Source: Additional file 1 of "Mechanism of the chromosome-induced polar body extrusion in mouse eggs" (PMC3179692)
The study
The authors inject DNA-coated beads, as a stand-in for chromosomes, into ovulated metaphase II eggs of CD1 mice. They study how chromosomes, the spindle and the cell cortex each contribute to the second meiotic division.

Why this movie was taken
To follow the microtubules and the injected DNA live in a bead-injected egg. A cluster of 3-5 beads was placed in the cortex, away from the egg's own meiotic chromosomes; here it lies at about 10 o'clock. Red is microtubules (injected rhodamine-tubulin), blue is DNA (Hoechst 33342, including the beads), and grey is the transmitted-light image. Maternal chromosomes are outside the imaged z-sections. Eggs were activated with SrCl2 in calcium-free medium to start anaphase; the zona pellucida was generally removed for such observations. Single panel, confocal z-sections at 37°C; the methods give a 7 min interval. 20 frames, no printed clock or scale bar; time of the first frame relative to activation is not stated. Part of a neighbouring egg is visible at the right in the first frame.

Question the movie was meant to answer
After activation, what happens to the microtubules, the DNA beads and the egg surface near the beads, and where does the bead DNA end up?

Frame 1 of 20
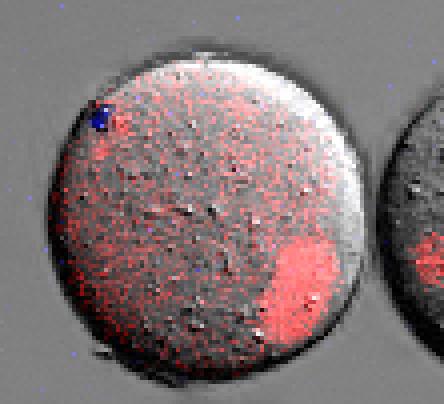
A mouse egg waits in metaphase II, with high CDK1 activity holding its acentriolar spindle near the cortex. In normal eggs, strontium triggers calcium oscillations that activate APC/C; cyclin B and securin are destroyed, the chromatids separate, and one set leaves in a small second polar body. Chromatin is known to guide both halves of this process: the Ran-GTP around it promotes microtubule assembly, and it also signals the nearby cortex to build an actin cap ringed by myosin II. DNA beads carry chromatin but no kinetochores or sister chromatids, so they test how much of the division chromatin near the cortex can drive without real chromosomes.

The bead DNA now sits as a compact cluster just beneath the membrane. Tubulin is modestly enriched on its cytoplasmic side, in two faint patches, so the beads have probably organised a small microtubule array, though its bipolarity is unresolved. The much larger dense tubulin mass near the opposite cortex is probably the maternal spindle; it shows no clear DNA signal, consistent with the chromosomes lying outside the imaged sections. The egg is round, with no bulge or furrow over the beads, so no cortical division response is visible yet. Anaphase onset cannot be judged from this frame.

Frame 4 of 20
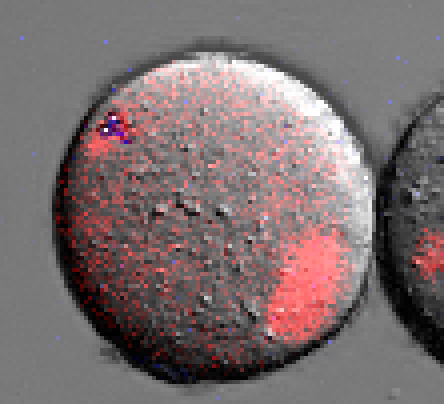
The beads are gathering microtubules around themselves and being rearranged within the array they appear to nucleate. Over about 21 minutes the local tubulin excess rises several-fold. The compact cluster opens into a short row running inward from the membrane, then regroups slightly deeper. The array, at first on the cytoplasmic side, comes to lie mainly beside the DNA along the cortex. One flank is clearly denser until the last step, when the two become more even.

This layout suggests a small, lopsided spindle lying parallel to the membrane, with beads near its middle. Motors and chromatin-driven microtubule assembly can build such a spindle without kinetochores, but two poles are not resolved, and rotation or a focus shift could explain part of the change.

The maternal spindle stays dense and similar in shape, with no visible midzone or furrow. The membrane over the beads remains smooth, so neither site yet shows a visible sign of anaphase or polar body formation.

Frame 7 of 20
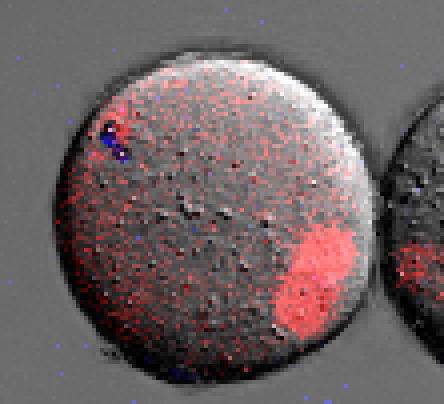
The beads' microtubules now look more like a small bipolar spindle, though an unstable one. Midway, tubulin lies on both flanks of the DNA along the cortex in similar amounts, while the beads spread from a clump into a short row pointing inward, roughly across the axis joining the two patches, much like a metaphase plate. Without kinetochores, this alignment probably reflects chromatin-driven microtubule assembly and motors acting on the beads and sorting microtubules.

The stronger tubulin signal switches to the other flank in the first step, and by the end the formerly dense flank has faded almost to the cytoplasmic level. The lopsidedness noted earlier was therefore not a fixed polarity; the small spindle may be tilting or rotating through the imaged plane, or its two halves may be growing unequally. The bead DNA has not split into two groups.

The maternal spindle keeps its length and width. A weak DNA signal begins to show across its middle at the end, as expected if its chromosomes still sit on a metaphase plate at the edge of the imaged sections. The surface stays smooth at both sites, so nothing here indicates anaphase.

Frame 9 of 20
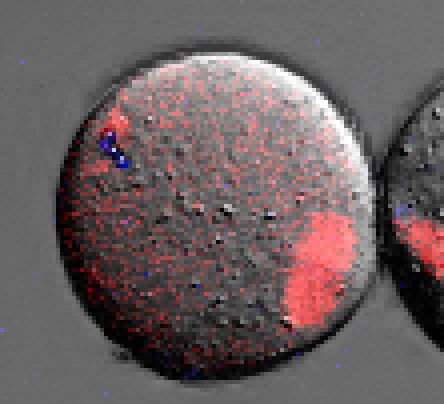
The bead DNA is holding its row beside a lopsided microtubule array, with no sign of separation. Over about 14 minutes the beads resolve into a cleaner single row pointing inward from the membrane. Tubulin gathers into a compact patch on one flank, with only a faint patch on the other, several times weaker. The arrangement still fits a small spindle lying along the cortex, but its second half is poorly built or sits mostly outside the imaged plane, and its poles remain unresolved.

The row fits a balance of motor and microtubule forces on the beads. Because beads have no cohesin-linked sisters for separase to release, any later partition would have to move whole beads.

The maternal spindle now shows a faint band of DNA across its equator, clearest at first, between two halves of tubulin. This is the best sign so far that the egg is still in metaphase, with chromosomes just reaching the imaged sections. The spindle lies along the cortex without a midzone or rotation. The neighbouring egg's spindle slides further into view with DNA near its tip, so small changes in shape or DNA signal could come from drift or refocusing. Neither cortical site shows a definite bulge or furrow.

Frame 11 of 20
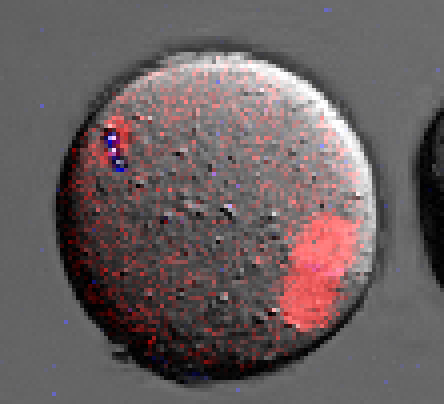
The bead spindle is growing more balanced and appears to be turning as a unit. Over about 14 minutes the tubulin around the beads roughly doubles, mainly because the weak flank fills in. In the last step the bead row swings about 20° away from its inward-pointing direction, and the flanking tubulin shifts with it: the stronger patch now lies on the cytoplasmic side of the row and the weaker one toward the membrane. The array therefore looks oblique to the cortex rather than parallel. In normal eggs the second meiotic spindle turns only after anaphase onset (PMC8448345). This could be the start of an equivalent turn, but the spindle tilted earlier too, so wobble is possible. The row stays intact, with no bead partition.

The maternal spindle keeps its faint DNA band at the equator, between two halves of similar length, and still lies along the cortex. Its chromosomes have therefore not separated, so if the bead spindle is turning, it is doing so while the egg is still in metaphase. Neither cortical site visibly bulges or furrows.

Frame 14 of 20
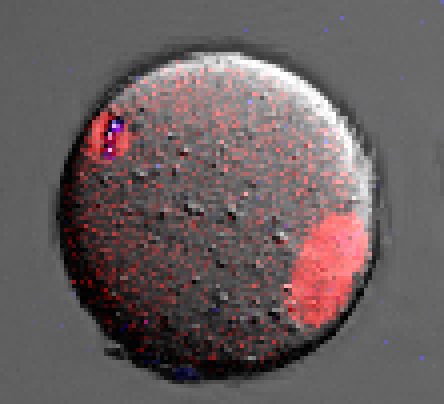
The egg is leaving metaphase. For most of the interval the maternal spindle carries a clear DNA band at its equator, between two halves of tubulin, as expected of a metaphase plate. In the last 7 minutes that band disappears from the equator: faint DNA now lies about halfway out along one half, with a barely detectable trace in the other, and tubulin fills the middle. This is best read as anaphase onset, with chromatids moving apart and a midzone forming between them. The second set is weak, and refocusing could hide part of it, but a focus shift alone would not readily move the DNA along the spindle.

The bead spindle keeps turning in the same direction and is now close to upright, with one end toward the membrane and the other facing the cytoplasm. The bead row swings roughly another 30°, mostly in the last step, to lie nearly parallel to the membrane. Tubulin around the DNA increases again and flanks it on both sides, now strongest on the membrane side. This sustained turn makes the wobble I allowed for less likely. Actomyosin may drive it, although actin is unlabelled. The beads remain one row between the two halves, so no DNA has been partitioned. Neither site shows a clear bulge or furrow.

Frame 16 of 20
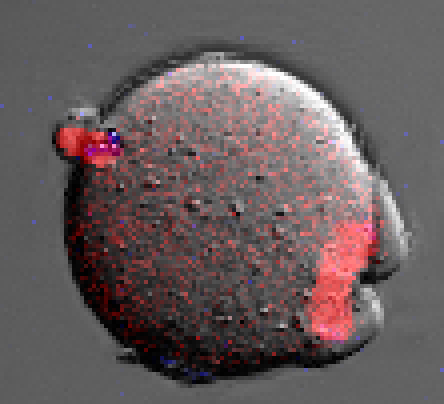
The egg is in anaphase and its cortex starts to divide at both sites within the same few minutes, so a shared drop in CDK1 activity probably released both. At the maternal spindle, a one-sided furrow first notches the membrane over the midzone, then deepens between two bulges. The spindle narrows by about a quarter and then lengthens while still lying along the cortex. Its faint DNA moves out from half-way positions to cap both tips, so the chromatids have clearly separated.

Over the beads, the membrane rises only slightly at first, then pushes out a small bud. The bead spindle lengthens by about a third, carrying tubulin into the bud while the rest still surrounds the beads. In earlier work DNA-coated beads, but not uncoated ones, raised cortical caps and protrusions, which required actomyosin (PMC2746308). Chromatin without kinetochores is therefore the likely trigger here, probably through Ran-GTP, actin and myosin II.

The bead DNA stays in the egg, its outermost bead near the bud's neck. The row keeps turning the same way, past parallel to the membrane and toward the bud axis, so the plate-like order is being lost. The neck remains open, so the beads' final location is undecided.

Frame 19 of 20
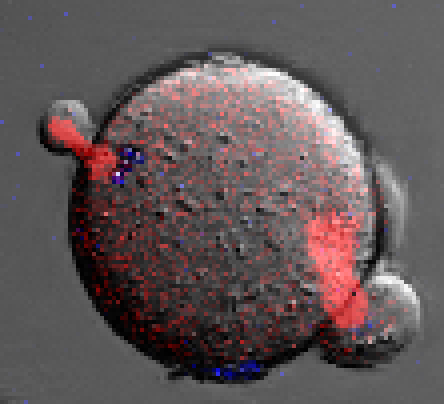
The egg is resolving both divisions into polar bodies, but the bead-driven one is leaving its DNA behind. Over about 21 minutes the bud rounds up and its neck narrows around a lengthening tubulin bundle continuous from bud to egg, probably a midzone-like array gripped by an actomyosin ring. All the beads move inward, by roughly a seventh of the egg's radius, to the bundle's cytoplasmic end, and no bead DNA is detectable in the bud. With no sisters to separate, the beads have moved as one group, probably through poleward forces, midzone growth or loss of the inner half-spindle. Injected sperm chromatin likewise moves undivided to one pole, but usually the outer one (PMC2746308). The bead row swings back to lie roughly across the axis, so the disorder I noted earlier was transient.

The maternal spindle rotates steadily, by about 10° per step and 30° in all, until one end enters one bulge, which rounds into a larger polar body, while the other bulge flattens. The furrow now crosses the spindle, with faint DNA on the polar body side, consistent with chromatid extrusion. In normal eggs, a deepening furrow and cortical attraction of both chromatid sets make the parallel position unstable, and the protrusion over the retained set collapses (PMC8448345). Neither neck is shown to have sealed.

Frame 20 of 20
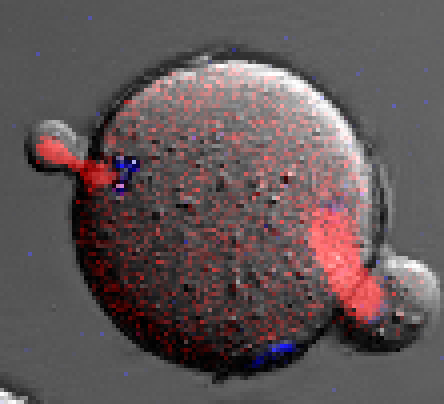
The egg is keeping the bead DNA while holding a bud with no detectable DNA, so cortical protrusion and DNA partition have come apart. Over about 7 minutes the beads stay at the cytoplasmic end of the tubulin bundle, which still runs through the narrow neck with its outer half in the bud and is now longer and thinner. The bead-driven site has thus built a microtubule array and a bud without dividing its DNA: with no sisters to separate, the bead cluster was retained whole.

The maternal division serves as the comparison within the same egg: faint DNA again caps both ends of the spindle, one inside the egg and one inside the larger polar body, as expected of segregated chromatids. The spindle lies straighter through its furrow, although much of its latest turn is the whole egg rotating, since both protrusions shift the same way. The DNA signal at the egg's edge, beside the polar body, shifts along too, so it is probably attached, perhaps a first polar body remnant.

Neither neck has visibly sealed. In related experiments, chromatin-induced protrusions lacking a spindle failed to pinch off, whereas those with one could complete (PMC2746308). The bundle makes sealing possible here, but the bud could still be resorbed.

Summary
Chromatin near the cortex of a mouse egg can organise microtubules and signal to the overlying actomyosin, while the cell-cycle state sets when division occurs. Between 0 and 42 min of recording, the bead cluster gathered tubulin and opened into a row across a small, probably bipolar spindle, whose two halves fluctuated. From about 56 to 91 min this spindle gained tubulin, became more balanced and turned from lying along the cortex toward upright. The maternal spindle stayed in metaphase, with faint DNA at its equator, until 84 min; by 91 min that DNA had left the equator, marking anaphase onset. At 98 min a one-sided furrow notched the cortex over the maternal midzone and the membrane over the beads began to rise. By 105 min a bud held one end of the bead spindle, and maternal DNA capped both tips of its lengthened spindle. By 126 min the bud had rounded up on a narrow neck crossed by a midzone-like tubulin bundle, with all the beads at the bundle's cytoplasmic end. The maternal spindle meanwhile rotated through its furrow into one larger polar body. At 133 min neither neck had visibly sealed.

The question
The bead-associated microtubules became a spindle-like array, turned toward the cortex, and lengthened into a bundle running through a polar body-like bud (frames 7, 11, 14, 16 and 20). The beads never split into two groups. They moved inward together and stayed in the egg, leaving the bud without detectable DNA (frames 16–20). The movie answers clearly for this egg up to 133 min, but only partly overall: the time of activation is unknown, poles are poorly resolved, actin is unlabelled, and the bud could still seal or be resorbed. Without an egg carrying DNA-free beads, the movie alone cannot prove that DNA, rather than the beads or injection, caused the bud, although earlier work reported that uncoated beads raise neither a cap nor a protrusion (PMC2746308).

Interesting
1. Both cortical responses began in the same 7 min step, just after the maternal chromatids left the equator, although beads have no kinetochores. A shared fall in CDK1 activity probably times both. Confidence is moderate, from one egg; sperm chromatin and maternal spindles also extrude in synchrony (PMC2746308). Test with a fluorescent cyclin B reporter and non-degradable cyclin B.

2. The bead spindle turned before its bud was visible and largely while the maternal chromosomes were still in metaphase, whereas the maternal spindle turned only after furrowing. In normal eggs rotation comes from a contracting furrow working against cortical attraction of both chromatid sets (PMC8448345), so an early turn without a furrow may use different forces, or a small spindle may simply turn more easily. The order is fairly clear; the mechanism is a guess, and projection could distort the angles. Test with 3D imaging of actin and myosin II while inhibiting each.

3. The beads went from mid-spindle to the inner end of the bundle, with little tubulin beyond them. The inner half-spindle may have collapsed, or midzone growth may have pushed the beads inward. Undivided sperm chromatin also moves to one pole but is mostly expelled into the ectopic polar body (PMC2746308), so the inward choice may be specific to beads or to this egg. Inward movement is well supported, but whether it is a rule is unknown. Test by scoring many eggs, marking bundle tubulin by photoactivation, and severing either half with a laser.

